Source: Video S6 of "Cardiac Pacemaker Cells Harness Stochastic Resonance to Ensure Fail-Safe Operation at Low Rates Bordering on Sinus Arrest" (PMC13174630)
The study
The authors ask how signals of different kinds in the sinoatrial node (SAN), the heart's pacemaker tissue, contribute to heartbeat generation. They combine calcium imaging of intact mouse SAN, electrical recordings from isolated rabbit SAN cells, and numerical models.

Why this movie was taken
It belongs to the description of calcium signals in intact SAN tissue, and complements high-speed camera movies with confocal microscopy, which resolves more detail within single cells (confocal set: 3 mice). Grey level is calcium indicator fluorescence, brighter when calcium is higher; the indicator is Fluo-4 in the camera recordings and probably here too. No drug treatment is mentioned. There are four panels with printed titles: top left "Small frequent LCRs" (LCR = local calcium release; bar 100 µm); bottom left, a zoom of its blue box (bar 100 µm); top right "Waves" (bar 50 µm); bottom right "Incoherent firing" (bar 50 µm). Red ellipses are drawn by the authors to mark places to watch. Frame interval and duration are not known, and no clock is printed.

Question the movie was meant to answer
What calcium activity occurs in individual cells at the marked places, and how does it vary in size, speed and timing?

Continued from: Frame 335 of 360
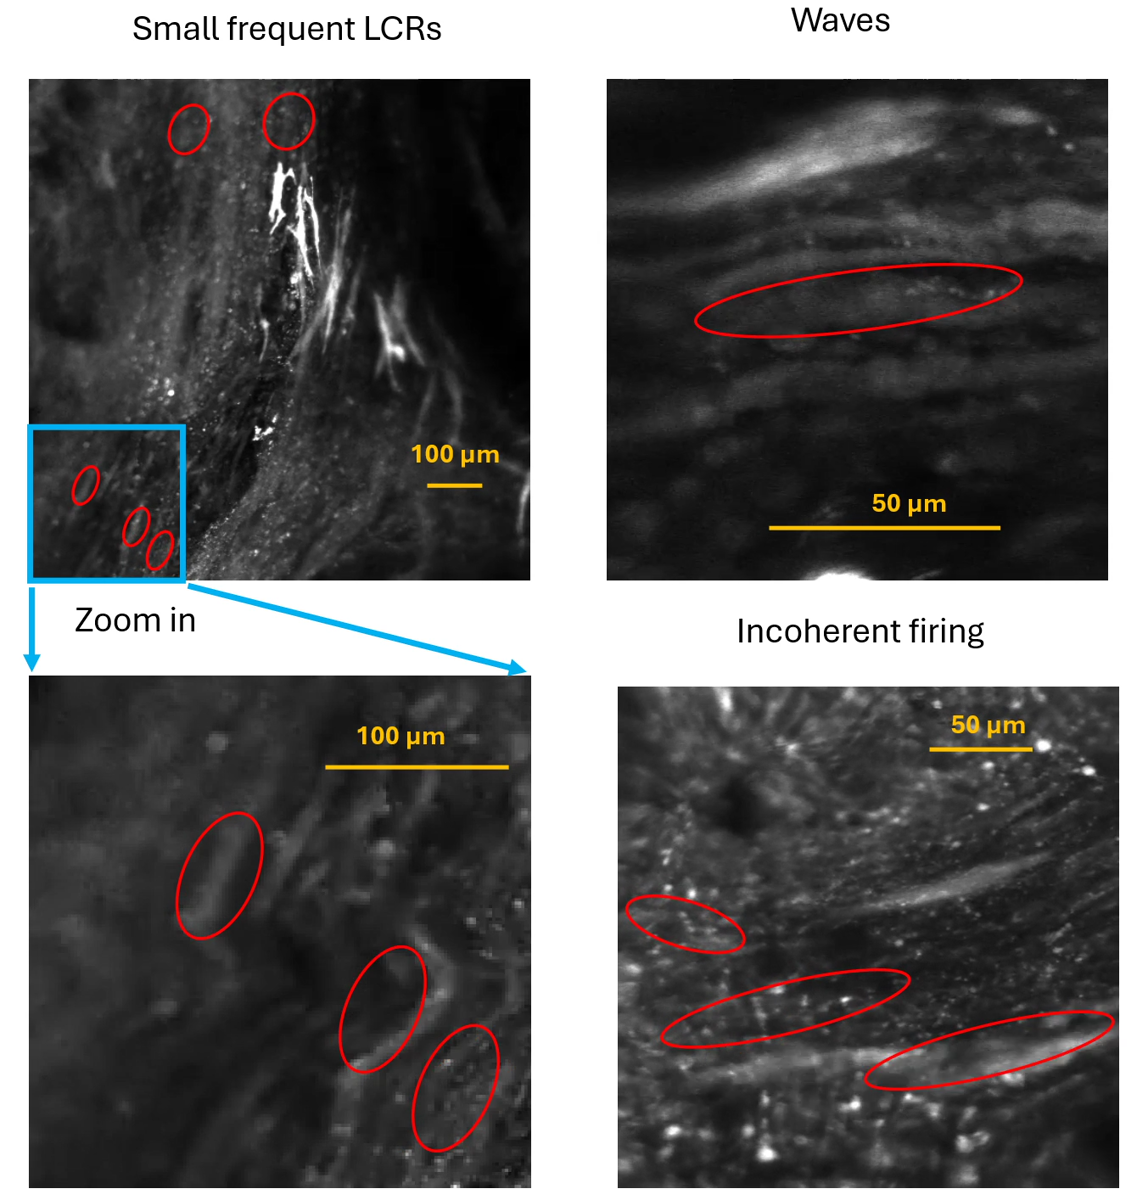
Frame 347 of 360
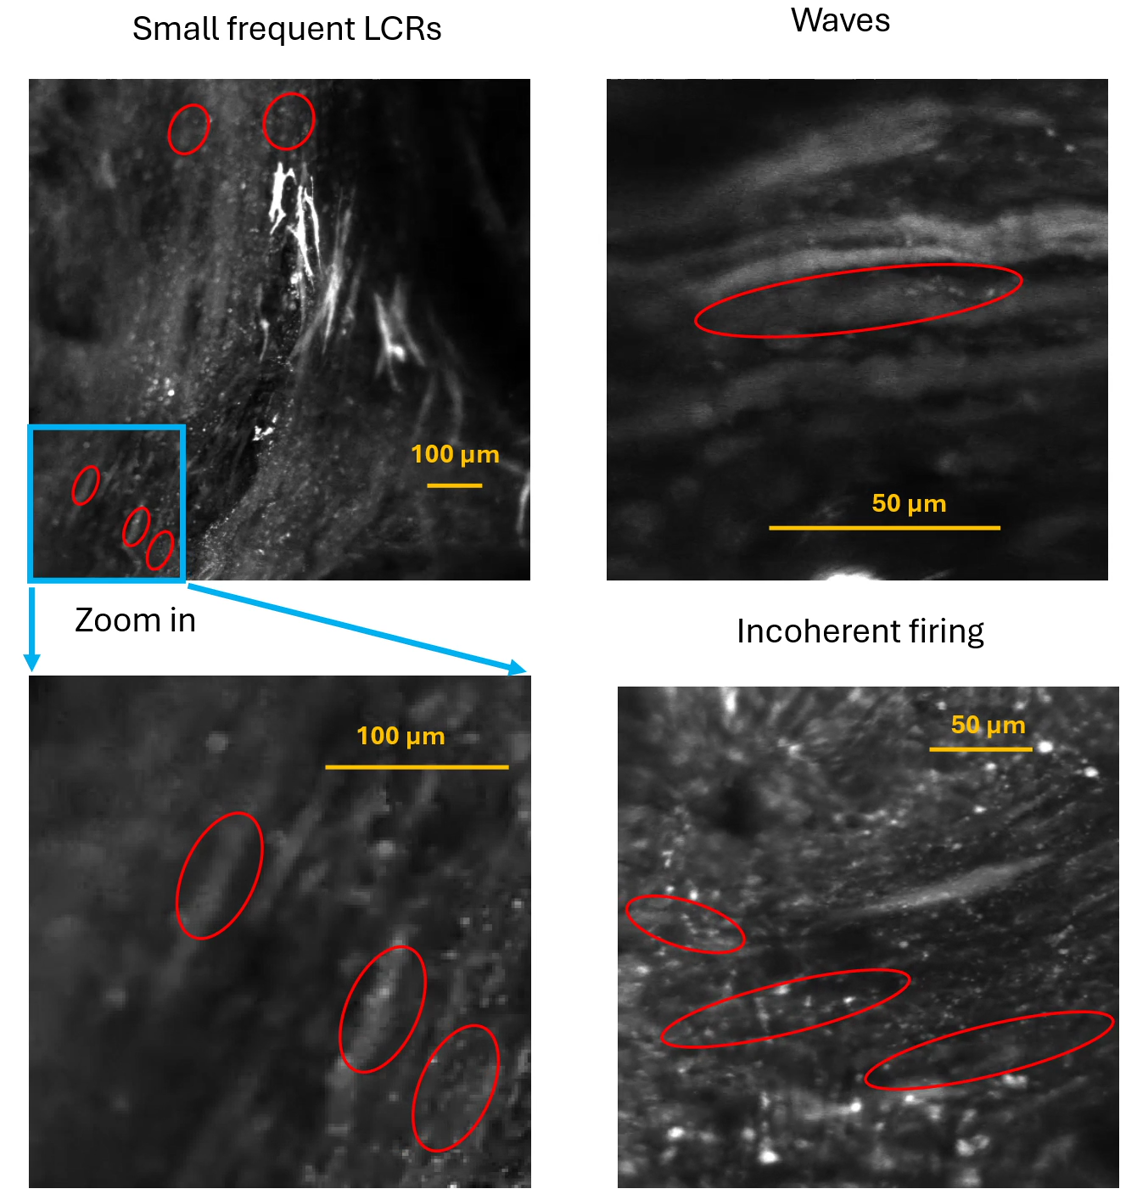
The thin cell along the marked cell's upper edge takes up calcium release from its right, while the marked cell stays quiet. The strand at the right brightens first, and the signal then covers the thin cell to its left end, consistent with regenerative ryanodine-receptor release moving leftward. The uppermost cell later dims while the thin cell remains bright, so its glow spans at least two confocal images and cannot be only a held one. Release there probably lasts longer than a brief transient, or clearance is slow. The loop predicts this event, already shown near frames 118 and 243, so it remains one observation.

In the incoherent-firing tissue, the right-hand cell and its band go dark together abruptly, and the left end of the left marked cell then brightens by about a third before fading. The middle cell stays quiet. This small late rise is the clearest activity in the left cell; it follows the joint event and does not accompany it, though the movie holds only one such recording.

The zoomed tissue recovers from its bend, and no local release is seen in this interval.

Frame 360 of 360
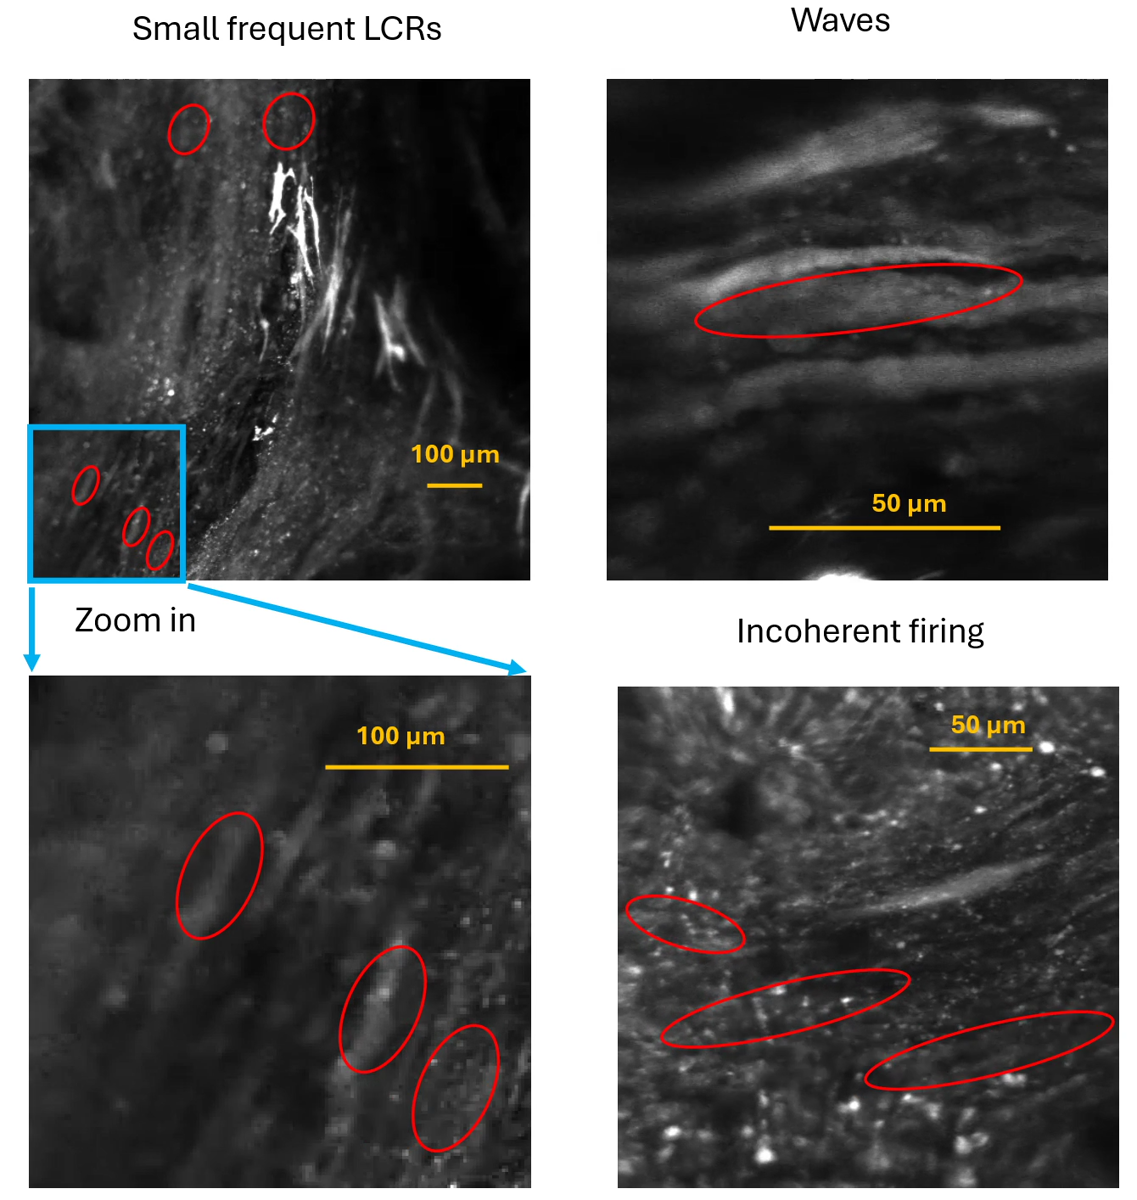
The marked wave cell ends its quiet period as its upper neighbour recovers. The thin cell stays lit while the strand feeding it from the right dims, so calcium is cleared there first, behind the leftward wave. The uppermost cell rebrightens and then fades partly. The marked cell's middle and right half then light with its left end still dark, and the long cell below brightens from its right side. The movie therefore closes on another showing of the same wave onset, still one observation.

In the incoherent-firing tissue, the middle cell lights along its centre and goes dark just before the right-hand cell and its band fire briefly together. This is the seventh showing of the same images. One pass holds only two middle-cell firings, three right-hand events and one left-cell rise, too few to define rhythms but enough to show that the cells do not all fire together.

Overview fibres buckle and recover, then the zoom bends and reverts, as once per pass of the LCR loop. Across that clip, discrete spot-like releases were seen in three marked places, so the movie supports small LCRs as well as waves and out-of-step firing, although the repeats say nothing about how frequent they are.

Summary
The sinoatrial cells in this tissue show three kinds of calcium signal: spot-like local releases, travelling waves and cell-wide transients on differing schedules. From other work, ryanodine receptors release calcium from the sarcoplasmic reticulum, SERCA refills it, and sodium-calcium exchange removes calcium with an inward current that helps drive the next beat (PMC6121616).

All clips are short loops: the wave clip holds 31 images (repeating about every 117 frames), the incoherent-firing clip 14 (about 53 frames) and the LCR clip 11 (about 41 frames). Later showings add no independent events.

In the wave tissue, the marked cell carries several leftward waves in one pass (frames 129–136, 148–151, 155–163, 166–174), then stays dark for at least eight images. Its upper neighbour and the long cell below carry their own (frames 103–129, 140–155). Nearly everything changes in one image at frame 95, where the clip probably restarts, so order across that point is not real.

In the incoherent-firing tissue, the middle cell fires separately (frames 29–33, 52–58), the right-hand cell fires with a band to its left (34, 44, 68), and the left cell's left end brightens by about a third after one joint event (70–73). In the LCR clip, spots about 10 µm across brighten for one image. Sideways movement of the whole field, by up to about 40 µm, probably reflects contraction.

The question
The movie answers it in part. Size differs clearly: local releases of about 8–10 µm in the right zoomed cell (frames 41–43, up by nearly half) and about 10 µm at the two upper marked sites (33–35, up by about a quarter and a third); waves crossing up to about 50 µm of the marked cell; and transients filling most of the right-hand cell. The middle cell's second event shifts left by about 27 µm (52–58), so it may be a wave rather than an action-potential transient. Timing is uneven: right-hand events are about 10 and 24 movie frames apart within one pass, and the middle and left cells are out of step with them. Local release in the left and middle zoomed cells is not clear. Without a time scale, speeds and rates cannot be given, and one pass of 11 images cannot show that LCRs are frequent.

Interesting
1. Three neighbouring cells carry leftward waves, and the marked cell does so repeatedly within one pass. Release sites may be biased toward one side, or cells to the right may trigger them. The direction is fairly certain here, the cause is not. Longer recordings with the scan axis rotated would test direction; gap-junction block would test triggering.

2. The right-hand cell, its leftward band and tissue just below light as joint events, some with a straight edge suggesting a rise caught mid-scan (frames 64, 117), while the middle cell is mostly separate. The group could be strongly coupled cells or partly one cell. The joint firing is fairly certain, its cause is not. Membrane staining, dye transfer and voltage imaging would separate these.

3. The bright spindle-shaped cell beside these firing cells varies by less than 3%. It may be a non-pacemaker cell, heavily dye-loaded or calcium-overloaded. Its steadiness is fairly certain, its identity unknown. HCN4 staining, a ratiometric calcium indicator and a caffeine pulse would distinguish these.

4. The right zoomed cell's local release comes in the image just before a sideways shift of the tissue (frames 41–46). Late-diastolic release before a beat could explain this, but with one unlooped example it may be chance. Longer recordings with the beat marked by an electrogram would test it.

